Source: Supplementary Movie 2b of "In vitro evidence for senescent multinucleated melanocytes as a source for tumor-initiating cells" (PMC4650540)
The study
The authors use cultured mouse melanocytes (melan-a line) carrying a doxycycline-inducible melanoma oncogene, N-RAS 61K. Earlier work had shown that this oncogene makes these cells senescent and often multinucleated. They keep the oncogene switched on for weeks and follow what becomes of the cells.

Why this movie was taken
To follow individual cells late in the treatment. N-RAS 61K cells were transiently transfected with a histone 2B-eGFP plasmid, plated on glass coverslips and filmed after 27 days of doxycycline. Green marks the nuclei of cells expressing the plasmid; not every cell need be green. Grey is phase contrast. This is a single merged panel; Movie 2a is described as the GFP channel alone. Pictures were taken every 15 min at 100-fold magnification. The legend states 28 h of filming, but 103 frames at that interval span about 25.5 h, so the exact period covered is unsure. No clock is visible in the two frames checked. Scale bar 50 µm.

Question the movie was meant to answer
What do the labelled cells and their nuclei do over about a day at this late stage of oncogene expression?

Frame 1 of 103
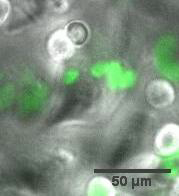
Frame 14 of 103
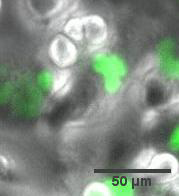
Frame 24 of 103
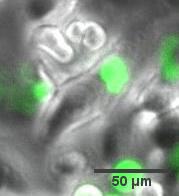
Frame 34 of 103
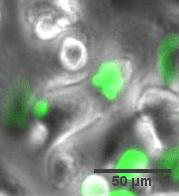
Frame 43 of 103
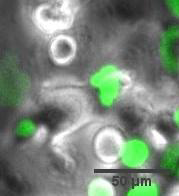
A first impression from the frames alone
The small H2B body may be the cell that later divides at the field edge. Seen: the small nucleus moves away from the cluster, looks larger by frames 62-65 than at the start, and reaches the side edge at about frame 70. A rounded H2B-positive cell appears at nearly the same height on that edge by frame 76 and divides by frame 82. The notes treat these as separate cells. Inference: position and timing suggest one cell that grew, rounded out of view and divided. As it began beside the cluster with a nucleus about the size of the later released one, it could be an earlier bud, giving a second case of a small-nucleus cell leaving a cluster and dividing.

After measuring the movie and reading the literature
Unmarked small cell at movie edge divides normally
One small labelled cell, already apart from a many-nucleus cell when filming starts, leaves the picture for only two frames and very probably returns to divide in two, but nothing shows that it came from the many-nucleus cell, and another unmarked cell divides in the same film.

Two tests that this finding needs cannot be run: the uncropped film and the time before frame 1 are not available. So the cell's identity across a short gap is inferred, and its origin is untested. All numbers concern one cell in one field.

What is seen is clear. In the GFP-only version of the movie the small nucleus is separate in frame 1, moves down and left, and is followed until its last sliver leaves the edge in frame 72. Only frames 73 and 74 are empty. GFP returns faintly in 75 and clearly in 76, within about 4 pixels of the exit point. No other bright lineage uses that edge in 103 frames. The returning cell is round and phase-bright, shows two plates and a furrow in frame 81, and gives two small nuclei. I put it at about 90% that this is the same cell.

The reader's other points are weaker. Apparent growth is partly focus and display gain: corrected H2B rises 1.6-1.9 fold against one reference nucleus, but hardly at all against the cluster. No frame shows the body joined to the cluster; the gap is already 13 pixels in frame 1. I first took the missing bridge as evidence against budding. The control corrects that: in Movie 1 a filmed bud loses its nuclear strand within about four frames. An earlier bud therefore stays possible, at about 25%.

An ordinary small cycling cell is likelier, about 60%. A lower-right labelled cell that was not seen leaving the cluster also divides, at frame 58. Of three divisions that I noticed, only the authors' arrowed cell is seen coming away from the cluster. Dividing small cells are thus part of this late culture, and closeness to a giant cell says little about parentage.

The paper says that small cells bud from multinucleated cells and divide. Figure 2c,d arrows mark the other cell; ours appears unmarked, with one daughter at the edge at 24h15. Supplementary Figure 2C is a still of small cells near giant ones. The text does not mention this cell. Division of small offspring of giant cells is known as neosis, and another paper warns that time-lapse cannot settle whether a small cell lies over, under or inside a giant one. What remains new is one unmarked division in a published movie: a useful reading note, of limited interest.

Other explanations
1. EARLIER BUD FROM THIS CLUSTER (the reader's inference), about 25%. For: nearness in frame 1, elongation towards the cluster's left lobe, gap widening from 13 to 29 px over frames 1-6, and Movie 1, where a bud loses its nuclear strand within about four frames. Against: 0 frames show attachment; nearness in a crowded field is weak.
2. SISTER OF THE CELL THE AUTHORS ARROW, both born in one ordinary division just before frame 1: about 10%, a sub-case of the main explanation. For: similar facing shapes in frame 1 and similar H2B before division (33,000 in frame 64 against 29,500 in frame 66). Against: the left lobe could not be followed to frame 51.
3. A DIFFERENT CELL ENTERS AT THE EDGE, about 10%. For: two blank frames, wider field missing, and other dividing cells exist nearby. Against: matching position and no other bright lineage at that edge.
4. DEBRIS OR DYING FRAGMENT, below 2%: orderly division.
5. SPLICE OR REPEATED FRAMES, below 2%: neighbouring cells run on smoothly through 69-80 in both movies.

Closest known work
Nearest: PMC4650540 (opened; source). Same movie and same kind of claim (a small cell leaves a multinucleated cell and divides) for a different, arrowed cell. Left as new: only that one further, unmarked small cell divides in this crop, with its leaving not filmed.
PMC1664585 (opened, passages): neosis review; small mitotically active cells bud from polyploid senescent cells, with video. Differs in cells and trigger.
PMC8334289 (opened, passages): time-lapse of irradiated 4T1 giant cells giving small proliferating cells. Different system.
PMC9368617 (opened, passages): irinotecan-treated MCF-7; small cells released; warns that time-lapse cannot tell whether a small cell lies under, above or inside a giant one. The same limit applies here.
PMC9865596 (opened, passages): irradiated U-87 cells; related only.
PMC4562906 (opened, passages): RAS-induced multinucleation mostly from failed mitosis; the reverse direction.
PMC11394378, PMC3858113: search abstracts only, not opened.

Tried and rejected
Missing nuclear bridge as evidence against budding: withdrawn, because the Movie 1 control loses its strand within about four frames of frame 90. Growth as proof of identity: not used, since gain drifts and focus changes area. Different cell entering: unlikely after the edge scan, not excluded. Tracing the left lobe to the arrowed cell: failed. First GFP threshold lost the dim body; redone with a local half-maximum. The automatic Movie 1 separation test merged a neighbouring nucleus in frame 96, so the images were used as well.

